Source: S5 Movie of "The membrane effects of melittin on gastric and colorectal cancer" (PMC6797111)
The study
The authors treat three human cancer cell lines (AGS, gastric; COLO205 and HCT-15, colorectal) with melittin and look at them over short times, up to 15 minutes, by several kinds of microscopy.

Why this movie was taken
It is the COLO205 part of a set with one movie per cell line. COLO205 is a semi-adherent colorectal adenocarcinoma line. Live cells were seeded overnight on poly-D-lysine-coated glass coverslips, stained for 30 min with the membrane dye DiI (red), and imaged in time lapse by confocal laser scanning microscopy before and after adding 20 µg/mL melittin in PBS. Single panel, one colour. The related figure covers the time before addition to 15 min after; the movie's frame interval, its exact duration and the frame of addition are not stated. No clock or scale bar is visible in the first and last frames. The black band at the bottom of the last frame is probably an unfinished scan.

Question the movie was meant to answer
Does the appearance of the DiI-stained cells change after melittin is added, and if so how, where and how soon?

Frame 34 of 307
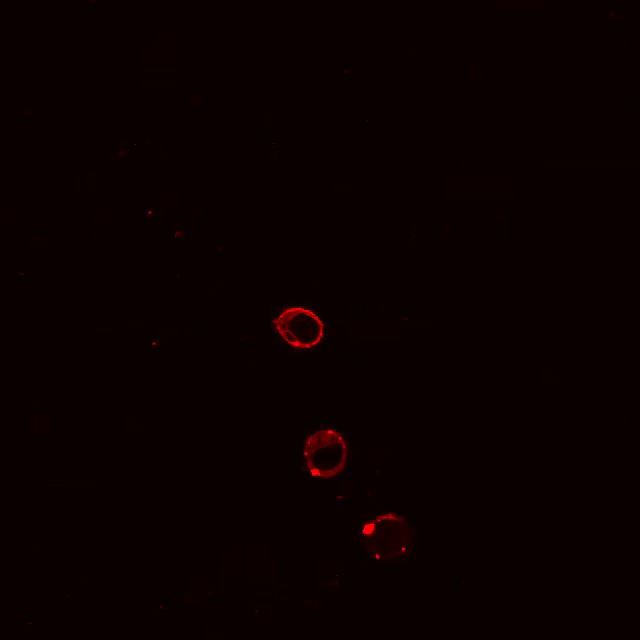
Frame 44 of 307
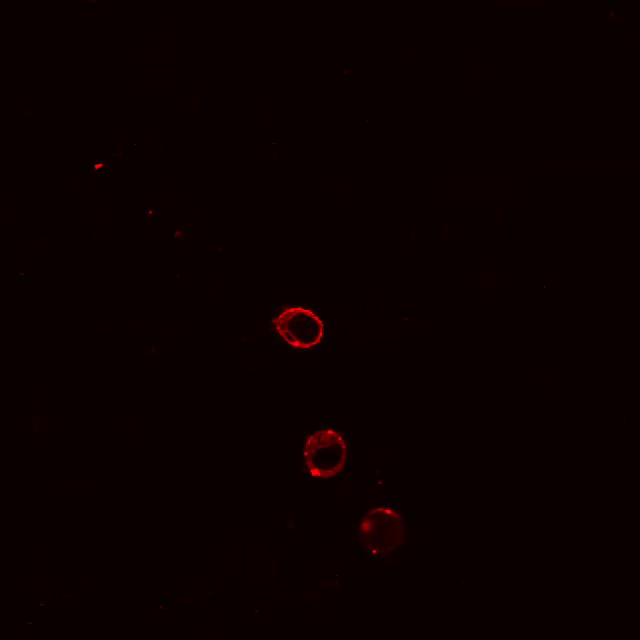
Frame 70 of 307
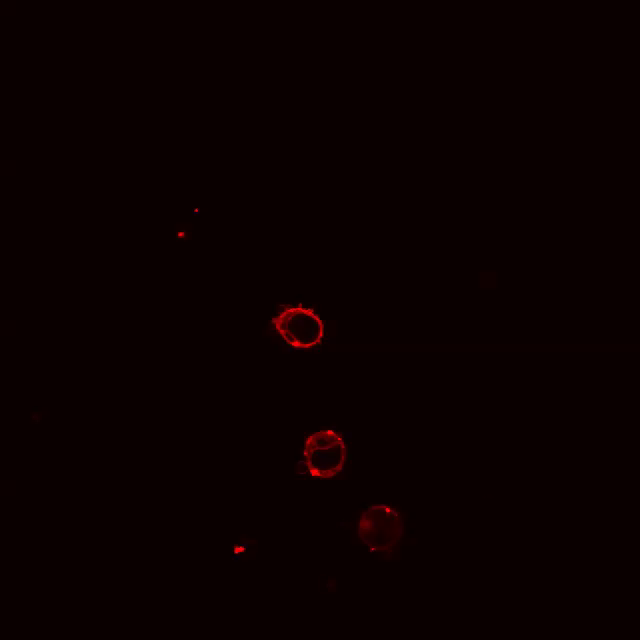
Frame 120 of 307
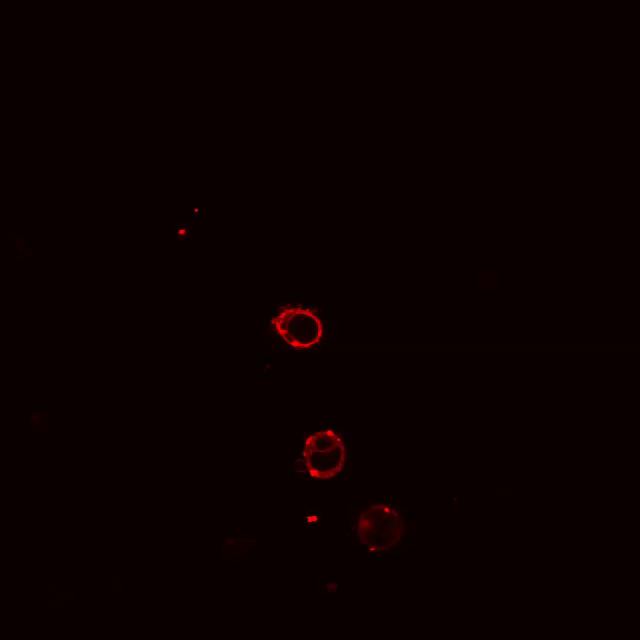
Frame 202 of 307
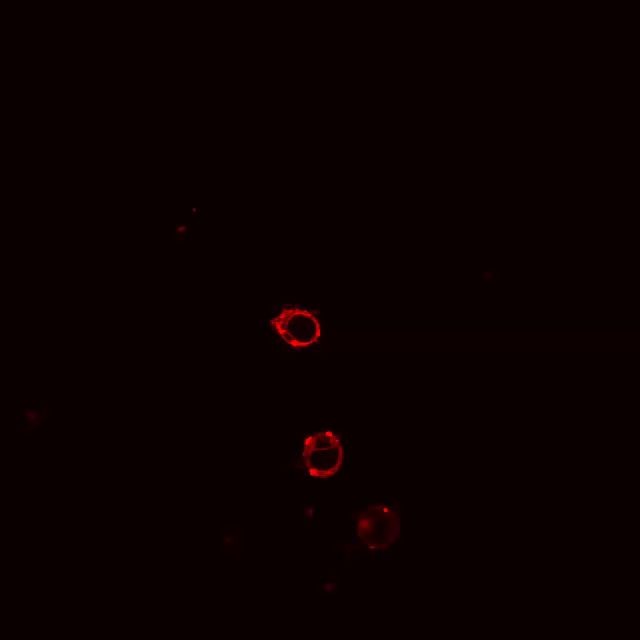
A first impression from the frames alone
Part of the late bright ring could be nuclear envelope or collapsed inner membrane, with the fringe as the real cell edge. Seen: diffuse cytoplasmic stain clears, a thin intense ring develops around the empty interior, and on the upper and outer flanks a weaker beaded layer lies outside it, separated by a gap. Established: DiI can stain internal membranes once it reaches them. Inference: on those flanks the ring may be the nuclear envelope or perinuclear membrane, and the faint outer layer the plasma membrane. If so, the ring's closed outline says little about plasma-membrane integrity there, and DiI may have redistributed inward or the cytoplasm been lost.

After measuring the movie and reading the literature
Bright ring is mostly the old cell edge
In one of three cancer cells followed after bee-venom peptide, the bright dye ring is mostly the original cell edge with small outgrowths forming outside it, although membrane from around the nucleus may add to part of the ring.

The decisive test, co-imaging with surface and nuclear-envelope markers, cannot be run here, so the identity of each layer is inferred. The structures exist, in one of three remaining COLO205 cells; the reader's assignment is mostly not supported, with a real grain of truth.

Baseline. A disturbance at frames 8-12 changes focus and removes cells, so I compare from frame 14. By frame 28 the unstained interior grows from 431 to 651 pixels at constant cell area, while summed stain falls about 10%. Stain is mainly squeezed into a crescent and rim. The void is probably the nucleus; drift in focus or a vacuole is not excluded.

Layers. On the left, an inner arc bordering the void is resolved from the rim at frame 30, before most of the fringe. At 120 degrees, frame 200, three maxima occur: 15, 18.5 and 25.5 pixels. There the rim is neither inner arc nor fringe. But only 7 of 36 directions show more than one line, so most of the ring cannot be split.

Timing. Fringe signal rises gradually, mostly over frames 67-90, while the smooth flank stays flat; the published panel shows it too. The upper edge does not jump inward: 20.4 pixels at frame 66, 20.6 at frame 72. Shrinkage fitted on the smooth flank predicts the 60-140 degree edge within 0.7 pixel at threshold 90, but errors reach 1.2 pixels at 141-170 degrees and 2.6 at threshold 60, where fringe counts as edge. The best reading is small outgrowths beyond the old boundary; what drives them is untested.

Against this reading. At 88-112 degrees the brightest point moves in 4.0 pixels while the edge moves 2.6, and late edges sit 0.4-0.9 pixel inside prediction. At 105 degrees radius 15 outshines 18.5 from about frame 110. Inner membrane may well contribute there.

Extent. The second cell has one local outside vesicle; the third is uninterpretable. Neither other DiI movie shows an obvious fringe by eye.

The reader's caution about integrity stands: in Fig 3B only 12% of COLO205 cells are viable after 1 minute at this dose, so a closed DiI ring does not demonstrate an intact membrane, though permeability was not measured in this cell. The paper already reports swelling followed by small blebs here and shows them in Fig 4B. Surface particles followed by shrinkage are known for melittin on liposomes, and spiculation on red cells. What remains new is a layer assignment in one cell; interest is low.

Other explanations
1. Reader's reading as written (ring = nuclear envelope, fringe = plasma membrane on those flanks): about 12%. For: inward excess at 88-112 deg. Against: rim precedes the fringe, inner line is resolved separately alongside, fringe goes beyond all earlier edges. 
2. Weaker form, not exclusive of the main explanation: late brightness at about 75-120 deg partly comes from nuclear-side membrane: about 50%. For: brightest-point shift. Against: 3-4 px separation, heavy compression, 5-17 saturated pixels in most late frames. 
3. Retraction fibres left by shrinkage as sole cause: about 13%. For: scale falls to 0.93. Against: fringe rises over f64-90 at scale 0.99-1.00 and extends outward. 
4. Compression/focus artefact: about 5%. For: 8-px blocks, jumps at 68, 135, 202, 269. Against: gradual rise, flat reference flank, same fringe in published Fig 4B. 
5. Void growth from focal drift or a vacuole, not the nucleus: about 40%; untested. 
6. Dye moving inward from the plasma membrane: not needed, since inner stain was already strong before addition (median 116 against rim 125.6 at frame 1); not excluded.

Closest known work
Nearest: PMC6797111 (source, opened), which reports swelling then small blebs in this very cell. Left as new: only the layer assignment (rim continuous, inner line separate) and the void growth, in 1 cell for the fringe. PMC3705284 (opened, passages): melittin on giant liposomes, particles on the surface followed by shrinkage; same order, but no nucleus and other doses. PMC5571175 (opened, passages): melittin makes red cells spiculated, then spherical, with vesiculation discussed; no nucleus. PMC6294780 (opened, passages): pyroptosis blebs at membrane rupture with nuclear rounding and condensation; the nuclear size change is opposite and the cause differs. PMC3167775 (opened, passages): lytic peptide changes membrane shape within minutes; no layers. PMC9865450 (abstract opening only): vesicle release after pore-forming toxins. Searches 23-30 found no DiI ring/nuclear envelope assignment after melittin; limited search.

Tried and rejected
Fixed-centre kymographs suggested a clean outer-to-inner hand-off at 90-105 deg; the smooth-flank outline test leaves most as whole-cell shrinkage with about 1.4 px excess. My first statement that the edge is predicted within 0.7 px on the whole fringed flank was too wide: it holds at 60-140 deg and threshold 90 only. Frame 1 as baseline rejected (refocus). Key-frame onset rejected. Threshold areas depend on brightness; frame interval unknown, so no rates. The third cell's sector counts are not usable: bright spots and motion. First script failed.

